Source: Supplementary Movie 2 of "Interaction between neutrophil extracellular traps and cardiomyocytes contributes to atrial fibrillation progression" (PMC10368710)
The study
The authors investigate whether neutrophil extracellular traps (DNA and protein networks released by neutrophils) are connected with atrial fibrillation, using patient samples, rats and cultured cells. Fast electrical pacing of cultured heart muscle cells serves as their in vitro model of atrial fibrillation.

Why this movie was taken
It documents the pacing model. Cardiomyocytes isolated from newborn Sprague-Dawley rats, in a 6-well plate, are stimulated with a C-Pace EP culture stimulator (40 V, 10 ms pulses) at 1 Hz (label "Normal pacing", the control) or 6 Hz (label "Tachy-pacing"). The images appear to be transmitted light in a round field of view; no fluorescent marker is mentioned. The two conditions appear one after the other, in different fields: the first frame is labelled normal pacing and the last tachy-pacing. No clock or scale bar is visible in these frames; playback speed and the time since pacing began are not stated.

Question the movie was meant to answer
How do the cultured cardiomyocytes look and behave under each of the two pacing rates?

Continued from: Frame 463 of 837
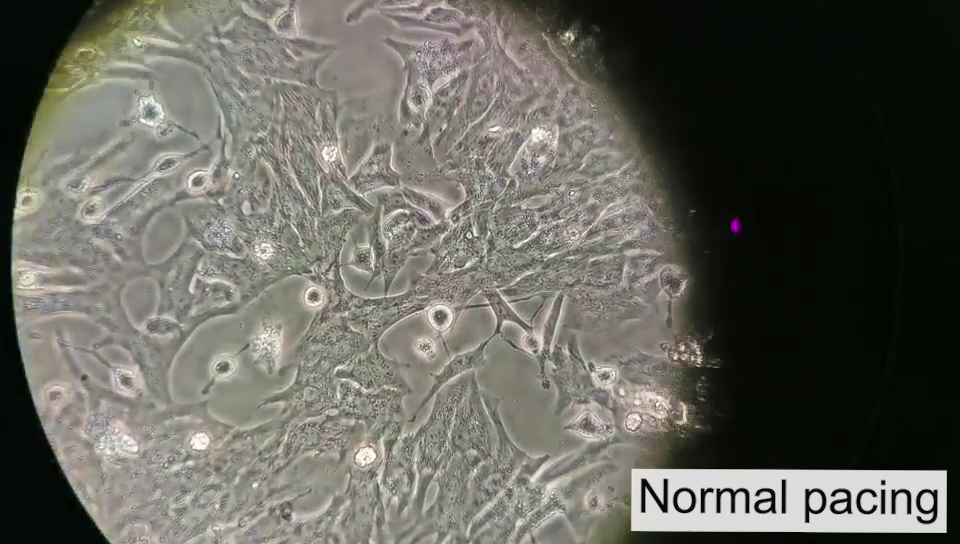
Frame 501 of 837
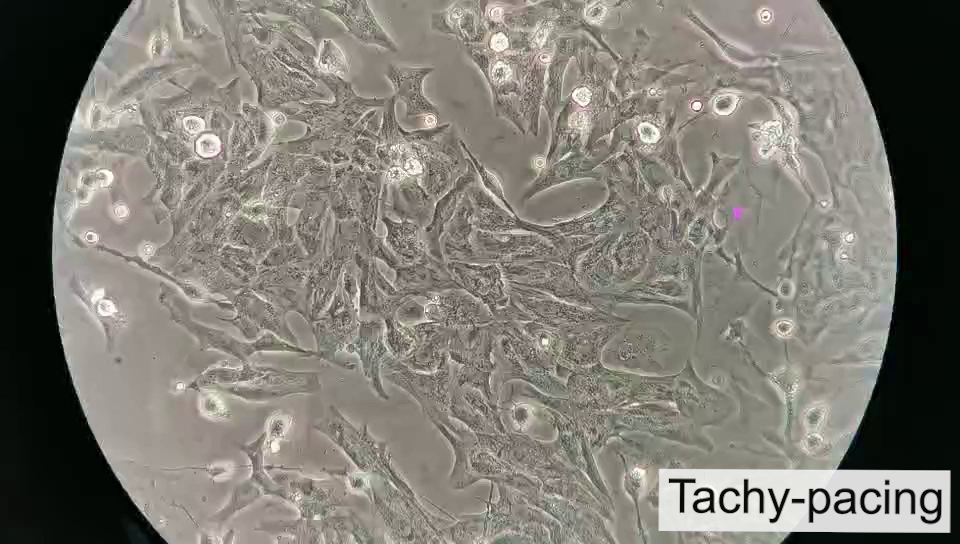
The movie has now switched to a culture under 6 Hz pacing, in a different field, so no difference from the last view can be read as cells changing over this interval. If these myocytes follow every pulse, each is re-excited before it has fully cleared its calcium, because neonatal calcium transients generally outlast 167 ms. Resting calcium and tension would then rise, and twitches would become small or partly fuse. Cells still refractory might instead answer only every second or third pulse.

The architecture resembles the control: elongated cells pack a central mat, strands border smooth-edged gaps, and thin processes cross the gaps, one reaching a rounded cell near the margin. The mat is not visibly balled up or torn from the dish, so there is no gross collapse. Rounded, phase-bright cells and a granular clump are scattered here too, but unknown pacing time and uneven plating prevent blaming the fast rate. One view cannot show beating.

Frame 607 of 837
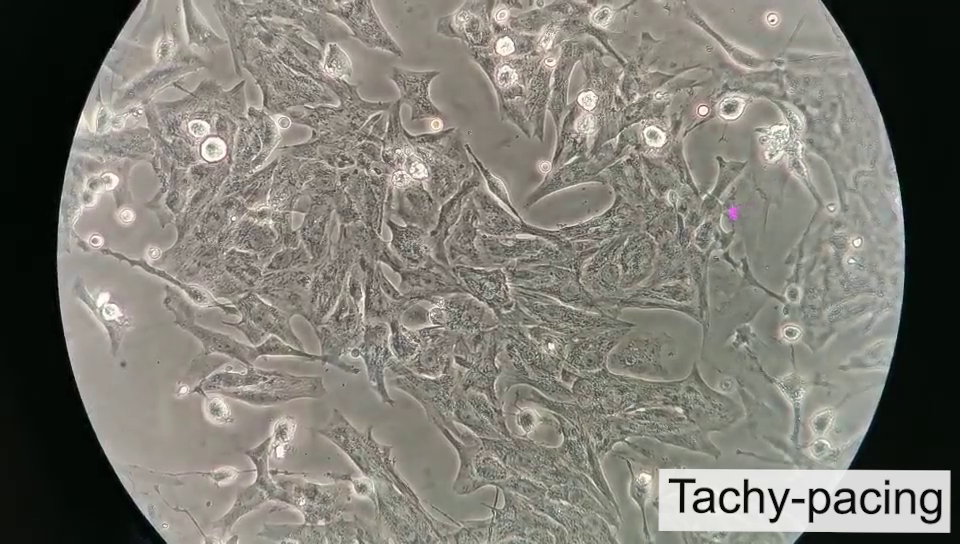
The culture beats rapidly and evenly under 6 Hz pacing. Strands across the mat pull and recoil together about once every ten frames, giving roughly ten twitches here. At 30 frames a second that is about three beats per second, where the stimulator would deliver six pulses, so the cells probably answer about every second pulse. That fits cells still refractory at 167 ms; in other neonatal rat cultures, light pulses captured stably only up to 3.1 Hz (PMC5431527). A fast spontaneous rhythm of similar rate cannot be excluded, because the pulses are not marked.

The twitches are faint at first and clearer by the end. Contraction may be strengthening, but compression can also hide small movements early in the clip. The rim of the oval gap moves slightly with each beat and returns, while the thin branched process reaching the rounded cell near the margin hardly moves. With relaxation between beats, there is no sign of contracture, visible detachment or new rounding.

A granular, thinly spread cell lies within one smooth-edged pocket, so not every such space is empty.

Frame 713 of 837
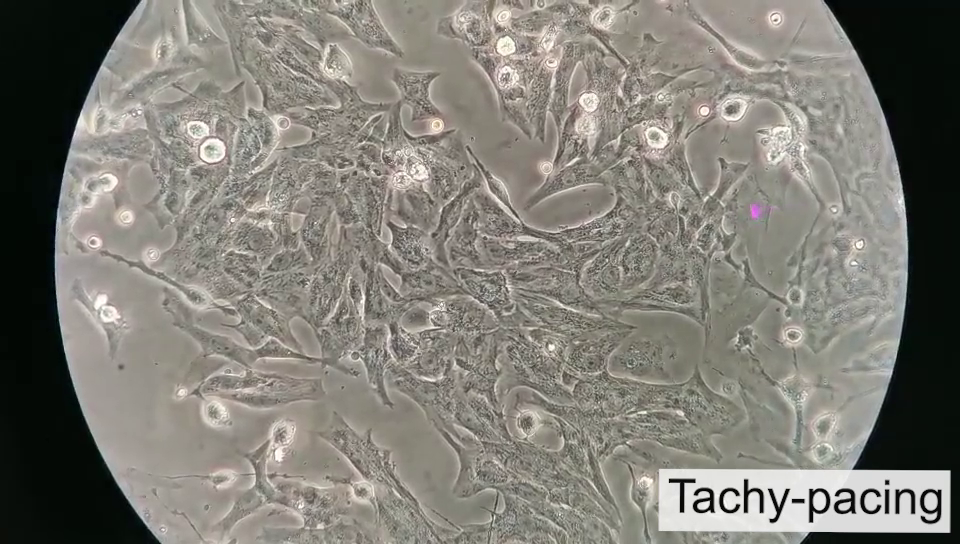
The fast, even beating continues under 6 Hz pacing, with about ten more twitches, again one every ten frames or so. The twitches grow over the first part of the interval and then level off. Larger beats at the same rate could mean that calcium stores are filling under rapid driving, a guess the movie cannot test, and a change in focus or compression could contribute. The mat moves in local patches that pull in different directions at the same time, as separate contracting cells in a coupled sheet would, and both sides keep the same rhythm.

At the mat's edge, one spread cell sits apart in open space with bright, rounded cells or debris on it. It keeps its length and both tapered ends and shows no clear twitch at the mat's rhythm. It may be a fibroblast, or a myocyte that the pulses do not excite on its own. The long, beaded process from the mat to the small rounded cell at the margin barely moves.

The oval gap returns to the same shape after each beat, so fast driving has produced no contracture here.

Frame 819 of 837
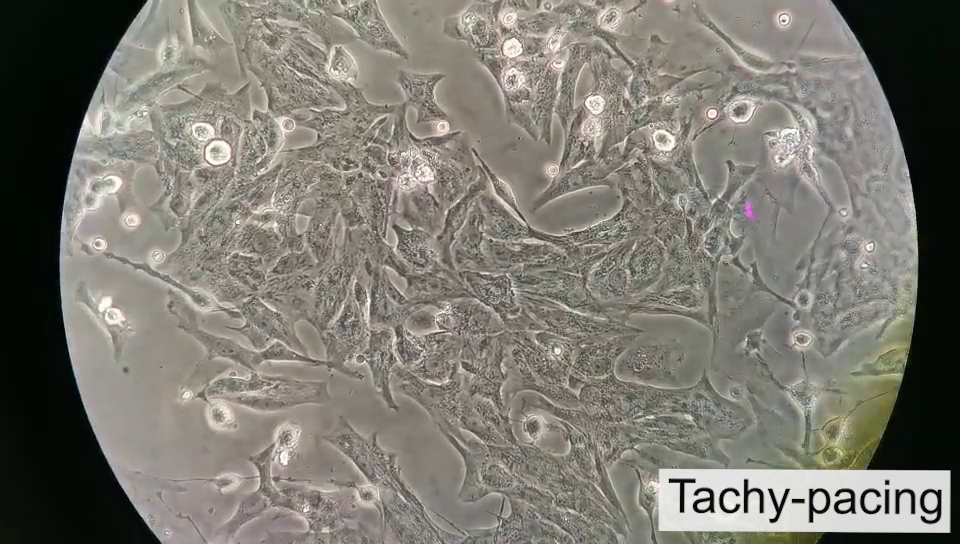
The network keeps beating about every ten frames, giving about ten more twitches of steady size. No beat is dropped and the spacing does not visibly drift, so the rhythm is locked to a regular driver, either the stimulator at about every second pulse or a fast pacemaker within the sheet. The interval is slightly longer than exactly two 6 Hz pulses at 30 frames a second, so this movie alone cannot choose between them.

Near the margin, a triangular granular cell is linked by a thin process to the rounded cell above it and sends a second process downward. These tethers, and the branched process from the mat, hardly move with the beat, so the strong contraction belongs to the packed mat and little force reaches the scattered cells outside it.

The discoloured light that spreads over this margin is optical: the rounded cells below dim and lose their bright halos without leaving. The mat relaxes between beats and shows no visible contracture, rounding or detachment.

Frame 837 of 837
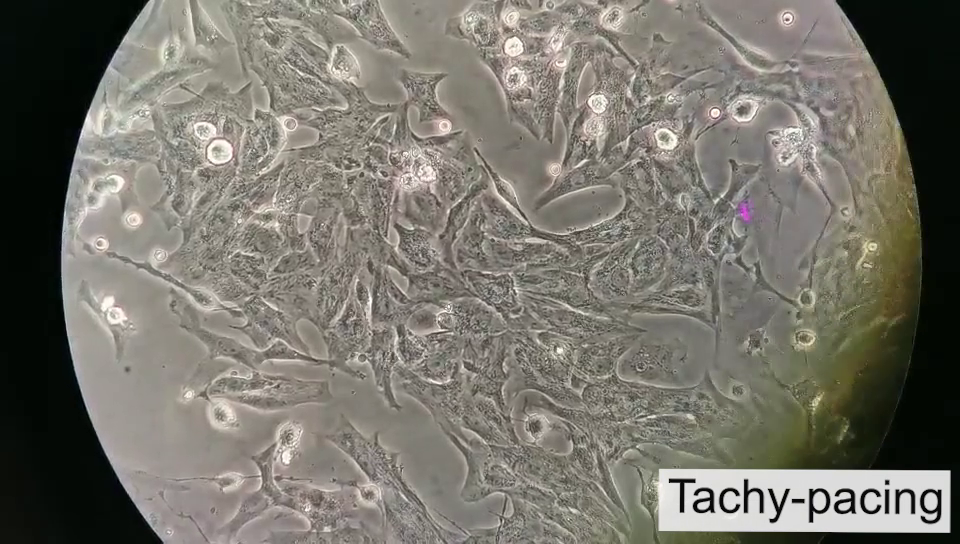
The culture is still beating as the 6 Hz segment ends, with two more twitches, near frames 823 and 833, at the same ten-frame spacing. At ordinary video speed this interval would include three or four pulses, which again fits about one beat for every two pulses. The viewing shadow hides the marginal cells and then partly lifts, and the triangular granular cell is still there, so it has not detached. A fine oblique process also runs toward it from the spiky granular cell nearby, giving it another tether. Its bright part looks displaced, but the shadow's edge distorts this spot too much to call that contraction.

The movie therefore shows two attached, patchy networks that both beat. The 1 Hz culture beats unevenly, with probable spontaneous extras, and the 6 Hz culture beats faster and evenly, at about half the pulse rate. Neither shows visible contracture. Any calcium overload or remodelling caused by tachy-pacing would need calcium, electrical or molecular measurements to detect.

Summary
In neonatal cardiomyocytes generally, a field pulse triggers an action potential, calcium release and shortening, then calcium removal and relaxation. Pacing at 1 Hz allows one second per cycle; 6 Hz allows about 167 ms, so cells may accumulate calcium or skip pulses.

Under 1 Hz (frames 1 to 463), elongated, branched cells formed a mat whose strands bordered smooth-edged gaps. The mat twitched together about two dozen times, at uneven intervals of 6 to 36 frames. Beats near frames 13, 43, 73, 103, 133, 193, 225, 285, 315, 347, 375, 405 and 436 fit a 30-frame spacing, one second at ordinary video speed, and are probably answers to the pulses. Most others fall between and are probably spontaneous.

After blank frames, a different culture appears at 6 Hz (frames 501 to 837). Its mat beat evenly about every 10.3 frames, roughly 2.9 times per second at that speed, about half the pulse rate. The twitches were faint at first and grew until about frame 660. Both mats relaxed between most beats, and I saw no contracture or clear detachment.

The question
The movie largely answers this. The cells look like attached, patchy networks with scattered rounded cells under both rates, and both beat. The control beats about 1.6 times per second, faster and less evenly than its 1 Hz stimulus; the tachy-paced culture beats about 1.8 times faster than the control, and evenly. These rates assume 30 frames a second, which the control's 30-frame spacing supports; the ratio needs only the same playback speed for both clips. The movie does not mark the pulses, so capture is inferred. The 6 Hz rhythm is about 2% slower than exact 2:1 following, so a fast spontaneous rhythm remains possible. The fields differ and pacing time is unstated, so the difference between them cannot be firmly attributed to pacing.

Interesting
First, cells labelled 6 Hz apparently contract at about 3 Hz (frames 535 to 837). In other neonatal rat cultures, light pulses captured stably only up to 3.1 Hz (PMC5431527), so 2:1 following is plausible. I am confident of the rhythm, less so of its cause; voltage or calcium imaging with a stimulus marker, and stopping the stimulator, would test it.

Second, the 1 Hz control carries extra beats, some closely paired with a later, weaker one (frames 369 and 375, 399 and 405). The control may thus be less regular than its label implies. I am confident of the pairs, and moderately so that the second is paced; recording the same field with the stimulator off would help.

Third, force stays mostly within the packed mat: rounded cells in gaps and thin marginal processes hardly move while nearby strands twitch (the large gap at 1 Hz; near the margin at 6 Hz). Some of these cells are tethered, but whether they are weakly coupled myocytes, fibroblasts or dying cells is unknown; live/dead dyes with troponin, vimentin and connexin-43 staining would tell.

